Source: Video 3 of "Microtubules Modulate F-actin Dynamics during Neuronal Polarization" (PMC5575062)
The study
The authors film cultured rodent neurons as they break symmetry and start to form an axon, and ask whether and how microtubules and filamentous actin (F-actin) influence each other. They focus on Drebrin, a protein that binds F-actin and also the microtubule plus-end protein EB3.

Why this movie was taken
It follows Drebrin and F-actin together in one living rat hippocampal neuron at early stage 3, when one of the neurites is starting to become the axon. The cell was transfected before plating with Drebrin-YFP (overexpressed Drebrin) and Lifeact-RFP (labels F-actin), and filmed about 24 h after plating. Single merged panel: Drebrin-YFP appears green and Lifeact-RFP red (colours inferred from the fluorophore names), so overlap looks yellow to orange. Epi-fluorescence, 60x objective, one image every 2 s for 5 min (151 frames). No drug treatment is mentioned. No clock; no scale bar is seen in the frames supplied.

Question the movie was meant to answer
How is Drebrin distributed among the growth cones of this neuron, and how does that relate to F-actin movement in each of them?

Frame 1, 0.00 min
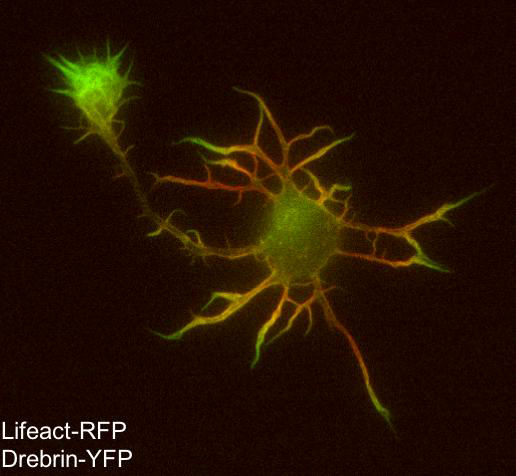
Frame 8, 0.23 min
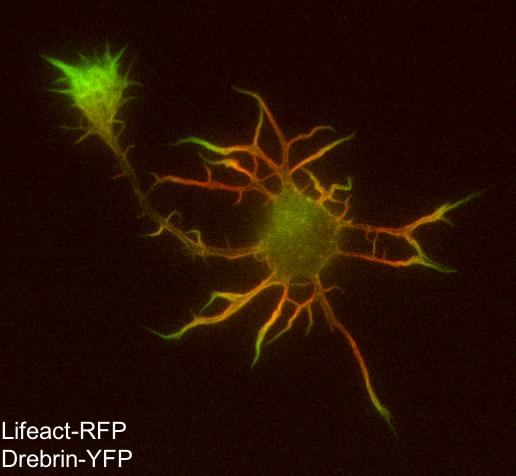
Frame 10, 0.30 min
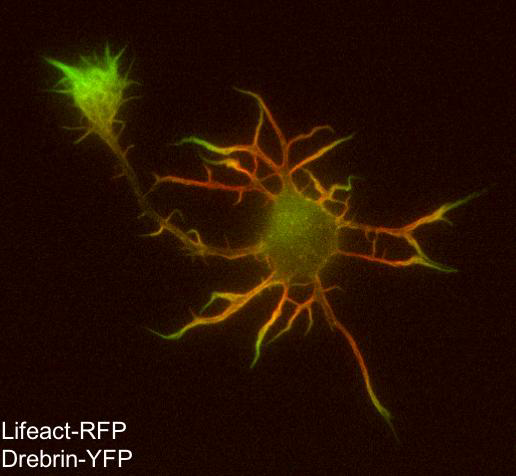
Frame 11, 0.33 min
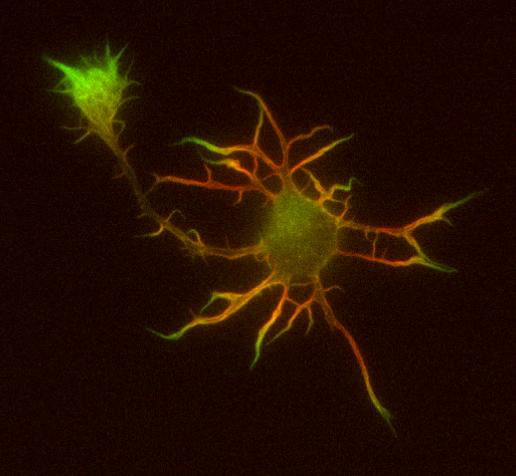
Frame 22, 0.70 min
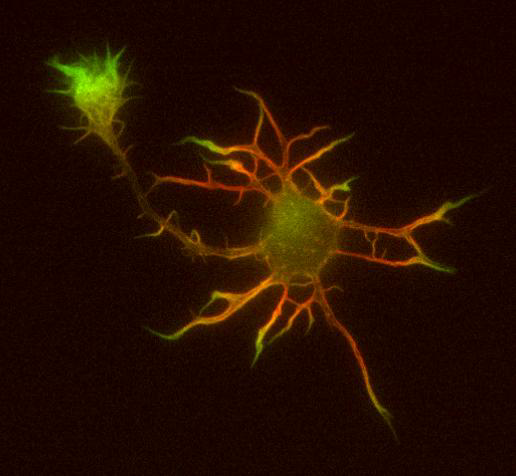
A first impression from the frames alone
One minor process loses its Drebrin-rich tip as it retracts and gains a new one when it extends again. In the frames this process has a Drebrin-rich hook and fine prongs until about 1.4 min. It is a smoother, Lifeact-rich hook by 1.73 min and mostly a Lifeact-rich loop for about two minutes. A fine Drebrin-rich tip then grows beyond the loop at about 4.4-4.83 min and is shorter by 5.00 min. The recovery runs against the cell-wide dimming of Drebrin-YFP, so bleaching alone does not explain the sequence. Inference: Drebrin may mark the growing state of a tip, perhaps because it prefers newly assembled filaments, rather than marking a neurite's identity. That would place growth state and axon fate as two separate influences on Drebrin. Thin tips are faint, and a tip entering focus or a chromatic focus offset could mimic part of this.

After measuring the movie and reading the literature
One process turns greener whenever it stretches out
In one neuron, one small process beside the cell body shows relatively more Drebrin than actin label at its tip when stretched out and less when folded back, mainly because the actin label changes, and tests for a link between Drebrin and growth itself found none that was clear.

Drebrin binds actin filaments and, through EB3, growing microtubule ends. In this cell it is brightest in the future axon's growth cone. The first reader saw one minor process lose and regain a Drebrin-rich tip and proposed that Drebrin marks tips that are growing.

Limits come first. This is one process, in one overexpressing cell, through one cycle. No soluble-YFP or volume control exists in the movies opened. Tested across the cell, the ratio rises with length in only 3 of 18 tips, one of them doubtful, and falls in 1. It is not a general rule here.

The sequence itself is real. The process has a thin green prong, folds into an orange loop, then extends with a greener tip. After drift, background and cell-wide correction its tip Drebrin/Lifeact ratio goes 1.97, 1.14, 2.20 while its base stays near 1. The correction matters because minor processes lose Drebrin signal and gain Lifeact signal through the movie. At matched brightness the extended tip still stands out, which argues against thinness alone without excluding it.

Drebrin per area changes little. Lifeact doubles on folding and falls on re-extension. The tip loses its green colour more than its Drebrin.

Growth direction adds nothing detectable. In this process velocity has no significant effect once length is allowed for, though the shortest lengths do favour extension. One of 18 tips shows a velocity effect, as chance would give. Regions just gained and about to be lost have similar ratios in the minor processes, the axonal growth cone and the Video 10 wild-type cell. A synthetic boost shows that the test could miss a modest effect in minor processes. The growth-state reading is unsupported, not disproved.

I favour position: stretched out, the tip zone samples outer actin with relatively little Lifeact; folded, it samples shaft actin. That is inferred. The paper's kymographs of this cell show a green distal edge in the axon and one minor process. Against it, skeleton ends show only a weak gradient, transient regions are no greener, and Supplementary Fig 1b shows endogenous Drebrin ending just inside phalloidin. Optics remain a live rival. Filament age, cofilin and probe competition are untested.

The source paper does not plot this process, but already reports Drebrin-rich tips coming and going over hours, with Fig 3c as the example. The passages read in six other papers show no minute-scale cycle. What is left is a single tidy example of a known kind.

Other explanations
1. Drebrin marks the growing state (first reader), about 12%. For: high ratio in both extended phases; the 22-25 px bin; U3; the limited power. Against: velocity tests, gain/loss test, green near-still tips. F14's ratio peaks during retraction (2.42 at f36-50, after maximum length at f16-35), but its correlation is not significant.
2. Thin-structure or background optics, about 20%. For: longer tips are dimmer in both channels and the change is larger in Lifeact; S142A-YFP also has a tip/shaft excess of 1.15-1.23 (wild type 1.33-1.43). Against: the tip stands out at matched brightness; a box around a nearby filopodium stays at 0.75-0.96 in 10 of 11 sampled frames, though it includes shaft (1.29 in the other).
3. Bleaching and rising RFP alone, about 2%: explains raw colour loss, not recovery.
4. Focus change, about 3%: both channels show the same shape together; no z data.
5. Contact with the lower process after about f124, about 3%: may confuse late tip identity, but the ratio had reached 1.44 by f101-120.

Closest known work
Nearest: PMC5575062 (source; opened text, Figs 2, 3, 7, Supplementary Fig 1). Same labels and cell; reports Drebrin-rich tips coming and going over hours and kymographs with a green edge. Left as new: one minute-scale reversible cycle in one minor process, with the change mainly in Lifeact.
PMC3356577 (opened, passages): distal drebrin in leading processes; no live cycle.
PMC4422745 (opened, passages): endogenous drebrin at process tips and filopodium bases, largely excluded from outer filopodia; runs against a Drebrin-rich outer tip.
PMC5537610 (opened, passages): drebrin in filopodia; discussion cites earlier work on drebrin extending proximo-distally.
PMC5331215 (opened, passages): drebrin recovery time 6.5 s after bleaching in granule-neuron processes.
PMC9068697 (opened, passages): Lifeact and cofilin occupy complementary filopodium zones, Lifeact at the tip; shows uneven Lifeact labelling, but in the direction opposite to that seen here.
PMC13443164 (opened, passages): drebrin-bound actin adopts an ADP-Pi-like conformation; a filament-age link is plausible, untested here.

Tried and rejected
Length rule for all tips: 3 of 18 positive, 1 of 18 negative, 14 neither. The simpler correlation without time or velocity gave hook, UL5, R8, F16 and F18 positive and L7 negative; UL5 and R8 did not survive. Several automatic tracks jump (UR, U3, F18).
Gain/loss at other delays: minor processes 0.99, 0.89, 0.92, 1.08; hook only 0.95 (0.86-1.68); S142A 1.12 (1.00-1.21) and 1.09 (0.99-1.18), borderline; S142D 0.98, 0.97; Video 4 1.02-1.07, no interval; F14 0.92-1.11.
Transient excursions: main 1.03 (p 0.22), Video 10 wild type 1.06 (p 0.23), S142A 1.04 (p 0.026), S142D 1.13 (p 0.0001); rise/fall 0.99 (n 17) and 1.04 (n 13); lateral sweeps are mixed in.
Whole-box totals near the hook are contaminated by the lower process after f119.

